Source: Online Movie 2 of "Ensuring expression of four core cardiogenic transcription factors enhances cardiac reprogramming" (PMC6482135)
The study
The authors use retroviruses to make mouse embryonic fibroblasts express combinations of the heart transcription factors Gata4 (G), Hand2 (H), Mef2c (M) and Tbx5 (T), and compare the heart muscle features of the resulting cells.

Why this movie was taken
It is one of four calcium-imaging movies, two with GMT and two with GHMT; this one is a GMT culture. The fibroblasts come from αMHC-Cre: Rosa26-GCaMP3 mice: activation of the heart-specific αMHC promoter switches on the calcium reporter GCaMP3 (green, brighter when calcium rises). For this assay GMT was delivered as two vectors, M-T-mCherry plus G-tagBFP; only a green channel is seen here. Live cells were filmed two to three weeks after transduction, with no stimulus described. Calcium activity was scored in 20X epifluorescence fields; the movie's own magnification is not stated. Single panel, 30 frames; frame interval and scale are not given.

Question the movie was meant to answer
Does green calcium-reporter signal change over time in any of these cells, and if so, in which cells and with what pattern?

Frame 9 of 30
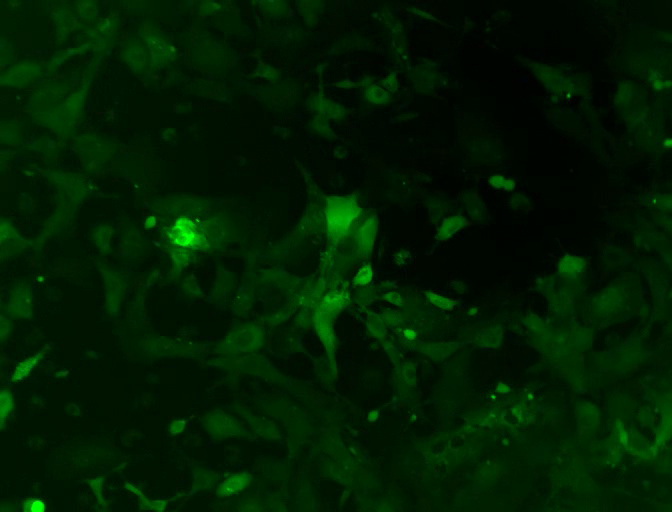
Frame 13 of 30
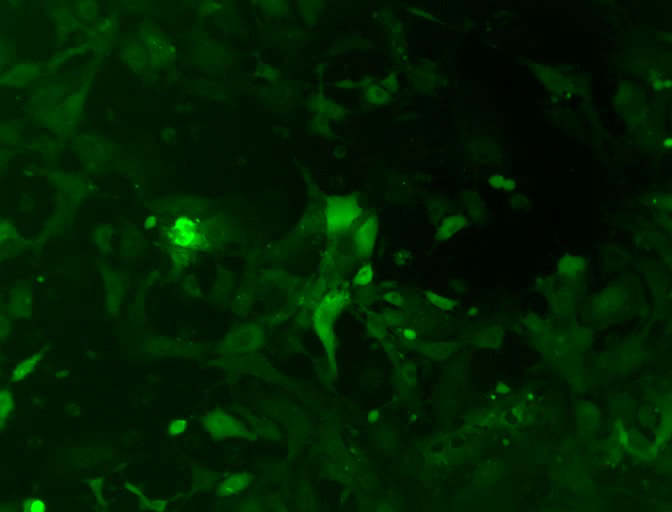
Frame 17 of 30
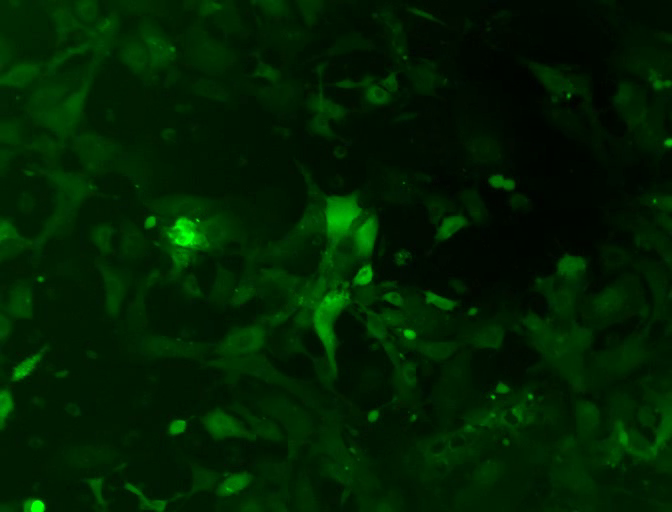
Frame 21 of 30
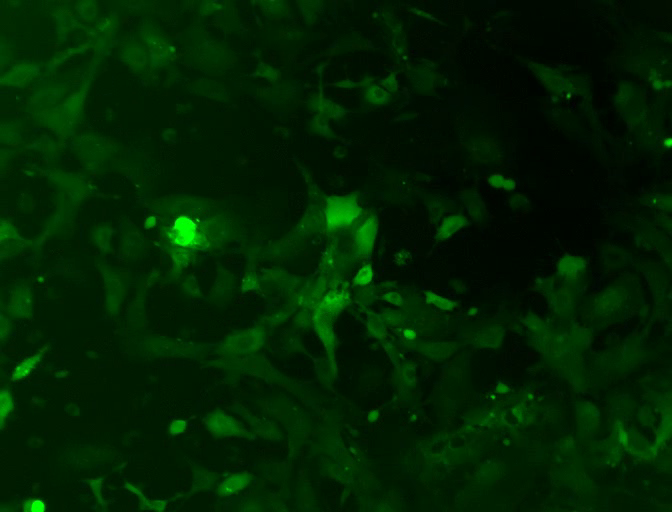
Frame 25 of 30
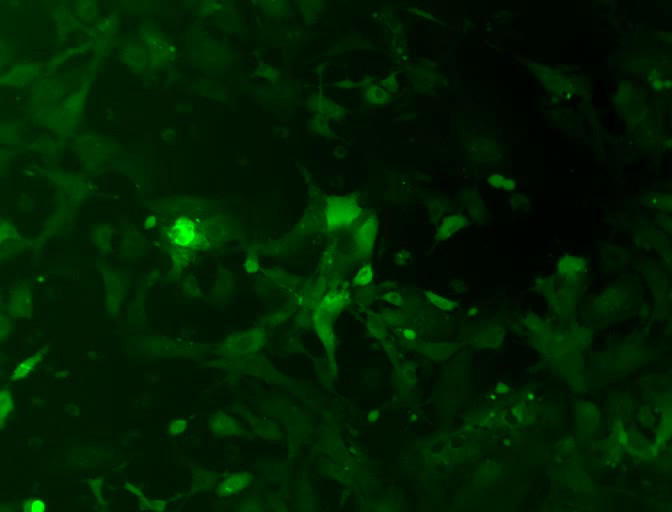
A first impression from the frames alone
A recurrent multicellular flash site whose intervals lengthen as its spread grows. Seen: the patch flashes at frames 6, 11-12, 19 and 27-28, so the quiet gaps become longer. The flash at frame 19 is stronger and reaches a broad adjacent area, and the one at 27-28 spreads outward. It does not follow the tapered cell. Inference: this may be a local pacemaker releasing a diffusible signal such as ATP from stressed, vacuolated cells, with slower refilling between larger events. That would be injury-type signalling rather than cardiac activity. Only four events are available and sampling is coarse, so the lengthening may be chance.

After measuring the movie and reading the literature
One calcium flash spot, sometimes spreading around it
In a culture of partly reprogrammed fibroblasts, one spot lit up with calcium four times and twice spread around what looks like a single nucleus, so a growing, slowing distress signal passed among many cells is not supported, although four events cannot tell one cell from two.

First, what could not be tested. The movie has no membrane or nuclear marker, no drug, and no stated frame rate. It cannot decide between one cell and two, or show what releases the calcium.

The flashes are real. A small patch beside dark round holes brightens in four events, frames 6-7, 11-12, 19 and 27-28, by 24 to 39 grey levels at peak against a usual fluctuation of about 1. Nearby quiet cytoplasm stays flat, and the rapidly flashing tapered cell is unrelated.

The trend is not there. Onset intervals are 5, 8 and 8 frames, which four random onsets would match in direction one time in five. The lit area is about 500, 450, 2650 and then up to 1300 pixels: not a steady growth, and roughened by video compression.

The light also need not be multicellular. In two of four events it spreads around one darker, nucleus-sized disc, and this middle zone never lights without the patch. The simplest reading, which I put at about 60%, is one cell whose calcium release stays local twice and fills the area around the nucleus twice. Only the fourth event shows a local start before the wide phase; the third appears whole.

Some measurements speak against that reading. A blurred area to the upper left flashes at 6, 13, 19 and 27, and at 6 and 27 the cytoplasm between it and the patch is dark. A wave in one cell does not explain this; a neighbouring cell might. Three of its four onsets coincide with the patch (0.4% for random times), but the pair was picked after looking and both have similar intervals. Weak coupling remains possible.

The behaviour was not clearly repeated in the three other calcium movies opened. A Movie 1 cell first seemed to match, but the early glow lies in a side lobe and leads the main flash in only two of its three events, no better than shifted traces. An automatic scan was uninformative: it missed the known event here.

A diffusing injury signal such as ATP has no support: nearby sites show no outward order, the next vacuolated site does not follow, and cell health is unmeasured. It is not excluded.

The paper counts flashing cells per well (Fig. 4E) and shows no time course or subcellular pattern in what I looked at. Mixed local and wave-like release is well known in frog oocytes. What is left is one modest, ambiguous example, worth a faster film but not a finding by itself.

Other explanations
1. Two or more neighbouring cells (P-cell and A-cell), firing independently or weakly coupled. About 30%. For: dark gap between A and P in 2 of 4 events; A's area at frame 27 reaches x362, beyond the frame 19 outline (x377); 3 of 4 A onsets coincide with P onsets (0.4% for random onsets; 2 of 30 circular shifts reach that overlap, counting the unshifted one). Against coupling: the pair was chosen after looking and both have similar intervals (7, 6, 8 and 5, 8, 8).

2. ATP or injury signal from stressed vacuolated cells, with slower refilling after larger events (first reader). About 5-8%. Against: no outward order of onset among nearby sites; vac2, next along the vacuolated strip, is uncorrelated with P (r = -0.16); the interval was already 8 before the largest event and stayed 8 after it. Not excluded: ATP, cell health and blockers are untested, and other sites (C at 12 and 18, the lower-right cell at 5-7) do sometimes fire within a frame of P, though no more than shifted traces do (13 and 6 of 30 shifts).

3. Codec, focus or exposure artefact. Under 5%. It shapes edges and areas but cannot make local flashes of 25-40 MAD while controls stay flat.

4. Cardiac-type beat. Unlikely here: irregular and partial. Frame rate is unknown, so not excluded.

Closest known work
Nearest: PMC4288706 (opened, passages): frog oocytes and a model, local calcium puffs interspersed with repetitive wave-like releases, with stochastic timing. Same: local events and occasional wide ones. Differs: fast imaging of a stimulated oocyte, proven IP3 receptors. What is left as new is only one example in a reprogrammed fibroblast culture.
PMC4300085 (opened, passages): abortive versus propagating waves, a model.
PMC3567046 (opened, passages): calcium sparks repeat at the same site in human iPSC heart cells; but these are much smaller and are reported as not associated with waves through the cell.
'W8B2' cardiac stem cells, PMC7646077 in a check (opened; search results list it as PMC7646077): irregular non-contracting GCaMP oscillations during cardiac differentiation; no subcellular spread in the passages read.
PMC6800441 (opened): same laboratory and reporter, counts only.
PMC3935923 (opened): counts flashing troponin-GCaMP cells.
PMC5553643 (abstract in search only, not opened): ATP/ADP-driven intercellular waves in microglia after mechanical injury, the first reader's mechanism.

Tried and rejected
Lengthening (5, 8, 8; 20% by chance). Steady growth of spread (496, 453, 2649, then 697 and 1313 px). Fixed lag to neighbours C, vac2 and the lower-right cell. Tapered cell as driver (r = -0.08). Artefact (controls flat). My own first claim that a Movie 1 cell repeats local-then-wide flashing: withdrawn after a check, because the early glow is in a side lobe, not at the main site, and its lead is not better than shifted traces. Automatic scan across four movies: not usable as evidence, since it missed the known event and runs near its time-reversed count. Many-site co-flashes in Movie 4 (4.6% active area at frames 18 and 28) were noted but not tested.

